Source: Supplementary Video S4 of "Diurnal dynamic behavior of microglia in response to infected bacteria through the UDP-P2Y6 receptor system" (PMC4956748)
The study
The authors use two-photon imaging through a cranial window in the somatosensory cortex of anaesthetised adult mice to film microglia after small local injections of ATP or bacteria, at two times of day: ZT2 (light, sleeping phase) and ZT14 (dark, waking phase).

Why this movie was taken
It is the ZT14 recording for live Porphyromonas gingivalis, a periodontal pathogen, to be compared with the same injection at ZT2 and with ATP injections. The identification rests on the file number and text; no label is visible in the frames. Mice are CX3CR1+/GFP, so microglia are green. Bacteria (3.6 × 10^5 CFU per ml) were injected 50–100 µm deep through a glass capillary (tip 3–6 µm) in fluid containing rhodamine-dextran, presumably the red streak entering from the left. Single panel. The methods give z-stacks of about 30 µm around the capillary tip, 1 µm steps, projected to 2D, every 5 min for 40 min, matching the 9 frames. No scale bar or clock is visible.

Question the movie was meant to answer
What, if anything, do microglial processes and cell bodies around the injection site do over time after bacteria are injected in the dark phase?

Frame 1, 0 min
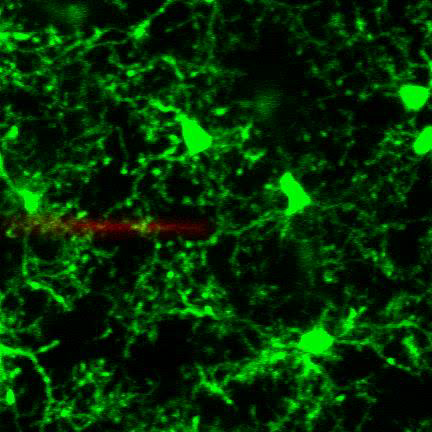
Microglia, the brain's resident macrophages, tile the cortex here, each holding its own territory with a small soma and finely branched processes. CX3CR1-driven GFP fills the cells, while the neurons, astrocytes and vessels between them are unlabelled; some of the dark gaps probably hold neuronal somata or vessels. Work in other cortical preparations shows that the somata normally stay put while the processes extend and retract over minutes. ATP or ADP from damaged cells, sensed through P2Y12, draws process tips toward an injury. Bacteria could act through that same damage signal or be recognised through pattern receptors such as Toll-like receptors, which usually work more slowly through gene expression. The experiment asks whether live P. gingivalis provokes directed process growth, soma movement or neither in the waking phase.

At this first time point the cells look ramified and surveillant. Several compact somata surround the capillary, marked by rhodamine-dextran, and their branches spread in many directions with no ring of swollen tips around its end. One soma lies right beside the shaft, and processes overlap it, though in a projection they may pass above or below. A single frame cannot show motility, so this is the baseline; any early response could reflect the puncture as well as the bacteria.

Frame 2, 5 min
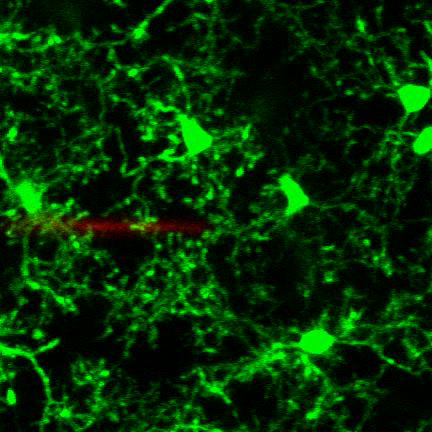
The microglia are still surveying five minutes in, and they have not mounted a visible collective response to the injection. Their somata and thick primary branches hold position, while the finest branches and tips are rearranged throughout the field, far from the capillary as well as beside it. That fits ordinary surveillance, in which actin-driven extension and retraction continually resample the neuropil.

Around the capillary tip the processes form no converging front or ring of swollen ends. The branch that the nearest soma beyond the tip held toward it is, if anything, less continuous now. A short curved strand has brightened between the tip and the large soma above it, the fine mesh beside the shaft looks somewhat denser, and the soma next to the shaft fuller. Faint out-of-focus cell bodies elsewhere have faded, so a small depth shift could explain part of this.

ATP acts on microglia within minutes elsewhere (PMC7769883), but tips still need time to travel: in other recordings from this study they gather at the capillary over roughly 5 to 20 min. The absence of a front at five minutes is therefore only weak evidence against an attractant.

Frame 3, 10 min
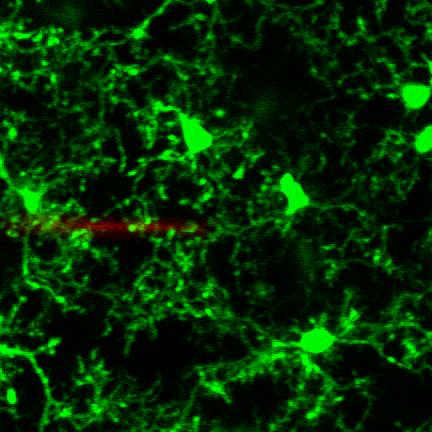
Microglial processes have now reached the stretch of capillary just behind its tip, which was bare until this point, but the population has not turned toward it. A small bright profile lies there for the first time. Farther along, where a thin branch already met the shaft at the start, the bulbous endings have become more distinct, and a knot of processes has thickened just below the shaft near the adjacent soma. This could be early local recruitment by low-level purine release or by the glass surface, or ordinary surveillance in which tips pause and swell; one interval cannot separate these, and in projection contact is only apparent.

The branch reaching from the soma beyond the tip is continuous again, so its earlier thinning was transient. The soma beside the shaft has lost its fuller outline, which supports a depth shift rather than real swelling. Somata hold position, and distant processes keep rearranging without a shared direction, so any bacterial signal still seems weak or very local.

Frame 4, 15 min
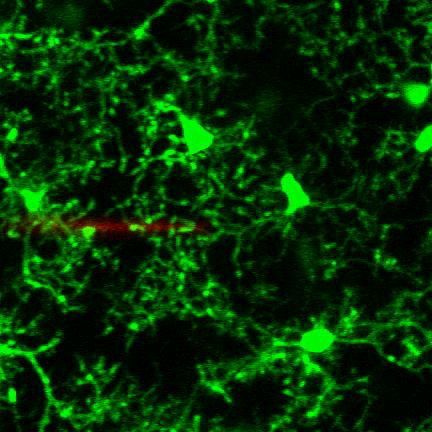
Microglia are holding their contacts along the capillary, and a first process is leaning toward one of them, while most processes go on surveying. The bulbous ending on the shaft and the profile near the tip have both lasted another five minutes, the latter larger and brighter. The knot just below the shaft has condensed into one compact bulb at its edge. Persistence makes chance passage of tips less likely and favours local stabilisation, probably through adhesion to the glass or weak purine signalling; a phagocytic cup is possible, but the bacteria are unlabelled.

Between the shaft and the large soma above it, short fragments have given way to longer, curved strands, and the branch reaching the tip from the soma beyond has become more distinct. Most strands point in various directions, but the curved one nearest the tip now slants down toward the contact, so a small directed element may be mixed with the remodelling. Somata stay put and no ring encloses the tip, so fifteen minutes of exposure has produced a sparse, contact-scale response, unlike the collective attraction to strong ATP seen in other preparations.

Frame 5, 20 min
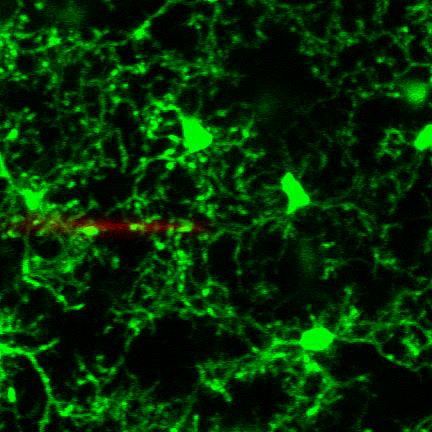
The microglia keep their contacts along the capillary and enlarge two of them, but twenty minutes after injection they still send no collective response to its tip. The bulb at the shaft's lower edge has flattened and lengthened along the capillary, its front moving toward the tip, while the profile near the tip has become brighter and about twice as large; the ending between them has hardly changed. A tip that spreads along a surface suggests adhesion with local actin remodelling, probably on the glass or the disturbed tissue beside it. Uptake of bacteria remains possible but cannot be seen.

Beneath the lengthened bulb, several short process fragments have disappeared or shifted. Closer to the tip, a clump has thinned into a beaded column whose upper end lines up with the tip contact. Processes are thus withdrawn in some places and held or aligned in others, which suggests a weak, short-range cue or selective adhesion rather than a gradient recruiting the whole neighbourhood. Somata remain in place; one distant soma has dimmed, probably through a small depth shift, so slight brightness gains at the contacts deserve caution.

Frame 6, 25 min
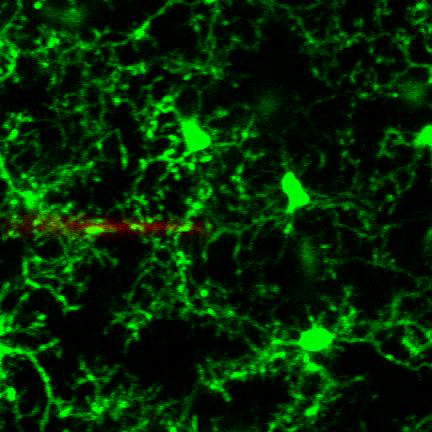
The microglia are strengthening local links to the capillary, but at twenty-five minutes they still show no collective chemotaxis. Near the tip, a thick, beaded process now leads from the side of the large upper soma to the persistent contact, and a strand below meets the same spot. That contact therefore looks like part of living branches rather than a stray fragment, though the projection cannot prove they join or say which cell owns them. The contact farther back along the shaft has drawn out further toward the tip, which fits adhesion and continued actin-driven spreading along the surface.

Beneath the shaft, isolated fragments have gone while a short forked branch has become clear, so retraction and growth still occur side by side. The soma beside the shaft and a distant one look dimmer, probably from a depth shift, and no soma has clearly migrated. Weak purine signalling or the glass itself could sustain these contacts; bacterial recognition remains untested.

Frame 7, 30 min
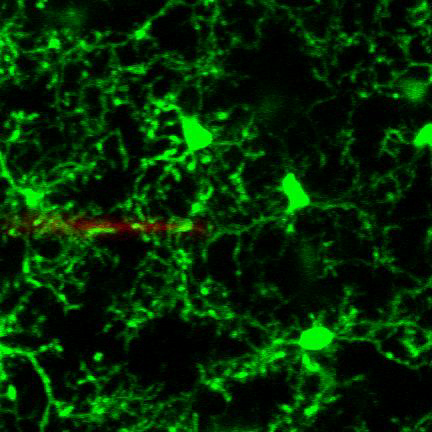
The microglia keep building their two main contacts on the capillary, but thirty minutes in the wider population is still not gathering around its tip. The contact farther back along the shaft has thinned from a bulb with a tail into a narrow strip, yet its front has moved on toward the tip; the one near the tip has broadened, and the ending between them is little changed. Spreading along the shaft fits adhesion with local actin remodelling, and a weak cue centred near the tip could also bias it forward; uptake of bacteria still cannot be judged.

The forked branch that appeared beneath the shaft has largely faded. The beaded link toward the upper soma has a gap just above the tip contact, although the contact itself has grown, so the link is being remodelled rather than lost. A small rounded profile has appeared in the process-poor area farther below, perhaps a swollen tip entering the imaged volume. The soma beside the shaft is brighter again, supporting a depth shift; all somata remain in place.

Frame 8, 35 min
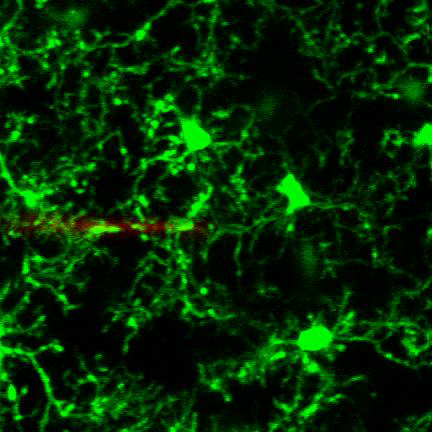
The microglia are visibly reinforcing the capillary near its tip, with the large cell above the shaft again the likely source, yet at thirty-five minutes there is still no mass attraction. The beaded link to the tip contact has consolidated into a thick process, and the thinner branch that has met the middle ending since the start now carries a thicker segment just above the shaft. The contact farther back has about doubled in area, regained its bulb, and pushed its front farther toward the tip. Growth at both main sites together, one of them creeping tipward, fits adhesive contacts with sustained actin support and leaves room for weak purine signalling from the tip.

Nearer the upper soma, curved strands have given way to short, rounded tips, probably by partial retraction, so the cell is redistributing its branches rather than sending them all to the shaft. The rounded profile farther below has shrunk to a faint remnant. Somata hold position and no ring surrounds the tip; bacterial uptake remains untestable.

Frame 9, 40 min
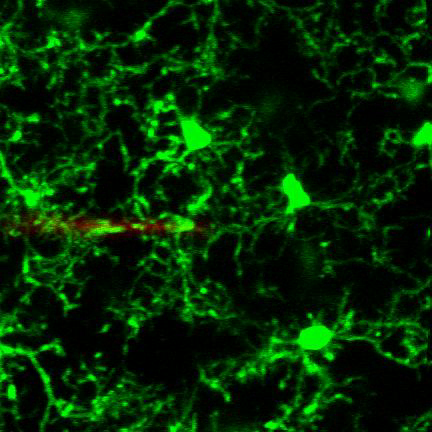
The microglia end the recording still surveying, with a small but real accumulation of processes at the capillary and no mass recruitment. The contact near the tip has broadened into a fuller bulb. The one farther back has lost its compact bulb for parallel strips, but it keeps its total area and its front has edged farther toward the tip. The thinner branch from the upper cell now ends in two short prongs just above the middle ending, which has itself weakened. Local adhesion and actin remodelling could produce this, but two contacts growing together near the tip also fit a weak, short-range attractant.

Beneath the shaft, the branches form a finer mesh, while small isolated tips remain farther below, so exploration continues there without a common direction.

Over forty minutes no soma migrated and no ring closed around the tip. Microglial signal within about one soma width of the tip nonetheless rose, while it fell slightly farther out. The injection of live P. gingivalis was thus followed by sparse, local recruitment here, which the glass or puncture alone might produce. The bacteria may release too little purine, or pattern receptors may act more slowly; this movie cannot distinguish these, show uptake or reveal a time-of-day effect.

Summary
Microglia patrol cortex by moving fine, actin-driven processes while somata stay anchored. In other preparations, ATP or ADP from damage, sensed by P2Y12, turns nearby tips toward the source within minutes (PMC7769883). Here the cells were ramified at 0 min. By 5 min fine branches had rearranged across the field, while thick primary branches and most somata held position through 40 min.

One ending midway along the shaft was present from the start and weakened late. Two other apparent contacts formed and grew. The one near the tip appeared at 10 min and enlarged into a full bulb by 40 min. The one farther back condensed at 15 min, then lengthened along the shaft until its front had moved about one soma diameter toward the tip. If somata are about 10 µm wide, that is roughly 0.4 µm/min, several times slower than process fronts nearing laser damage (1.6–2.6 µm/min; PMC6513965). A beaded process reached the tip contact at 25 min and thickened by 35 min; the large upper cell is its probable source. Elsewhere branches kept extending and retracting without a common direction. Adhesion to glass, weak purine signalling or bacterial recognition could each sustain these contacts.

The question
After the injection, microglial processes accumulated modestly at the capillary, but the population did not converge on its tip. Microglial signal within about two-thirds of a soma diameter of the tip roughly doubled between 0 and 40 min and rose by half in the next zone out, while it fell 10–20% farther away. No comparable gain was found at control positions elsewhere in the field. Somata showed no clear lateral migration. Comparing 0 with 10, 20 and 40 min shows the contacts appearing and enlarging without a closing ring.

The three other recordings from this study, unlabelled in the frames, all show dense masses of processes at the tip by 20 to 30 min, so this response is weak beside them. The movie cannot attribute it to bacteria, since no vehicle injection is shown, and single recordings cannot establish a time-of-day effect. Apparent contacts in projection may not touch, and movement in depth is poorly resolved.

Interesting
The two main contacts grew together, and the rear one crept toward the tip while the middle ending weakened. A weak cue centred near the tip, or spreading along glass, could explain this. I am fairly sure of the changes, unsure of the cause. Vehicle-filled capillaries and labelled bacteria would separate glass from uptake. Blocking P2Y12 would test ADP signalling, and blocking P2Y6 would test UDP, which elsewhere promotes microglial phagocytosis (PMC7407337).

Beside one of the distant somata, a process already largely curved at 10 min formed a loop by 20 min, still present at 30 min and smaller at 40 min. It might wrap a neuronal element or be a phagocytic cup, though crossing branches could mimic it. I am moderately sure of the loop, not its function. Neuronal labelling and full z-stacks would test this.

The soma just above it was bright at 0 and 10 min, began fading at 15 min and stayed dim from 20 min, while its neighbour stayed bright. Differing depths within a shifting stack are likeliest, but movement in depth is possible; confidence in real movement is low. Deeper stacks with a vessel reference would decide.

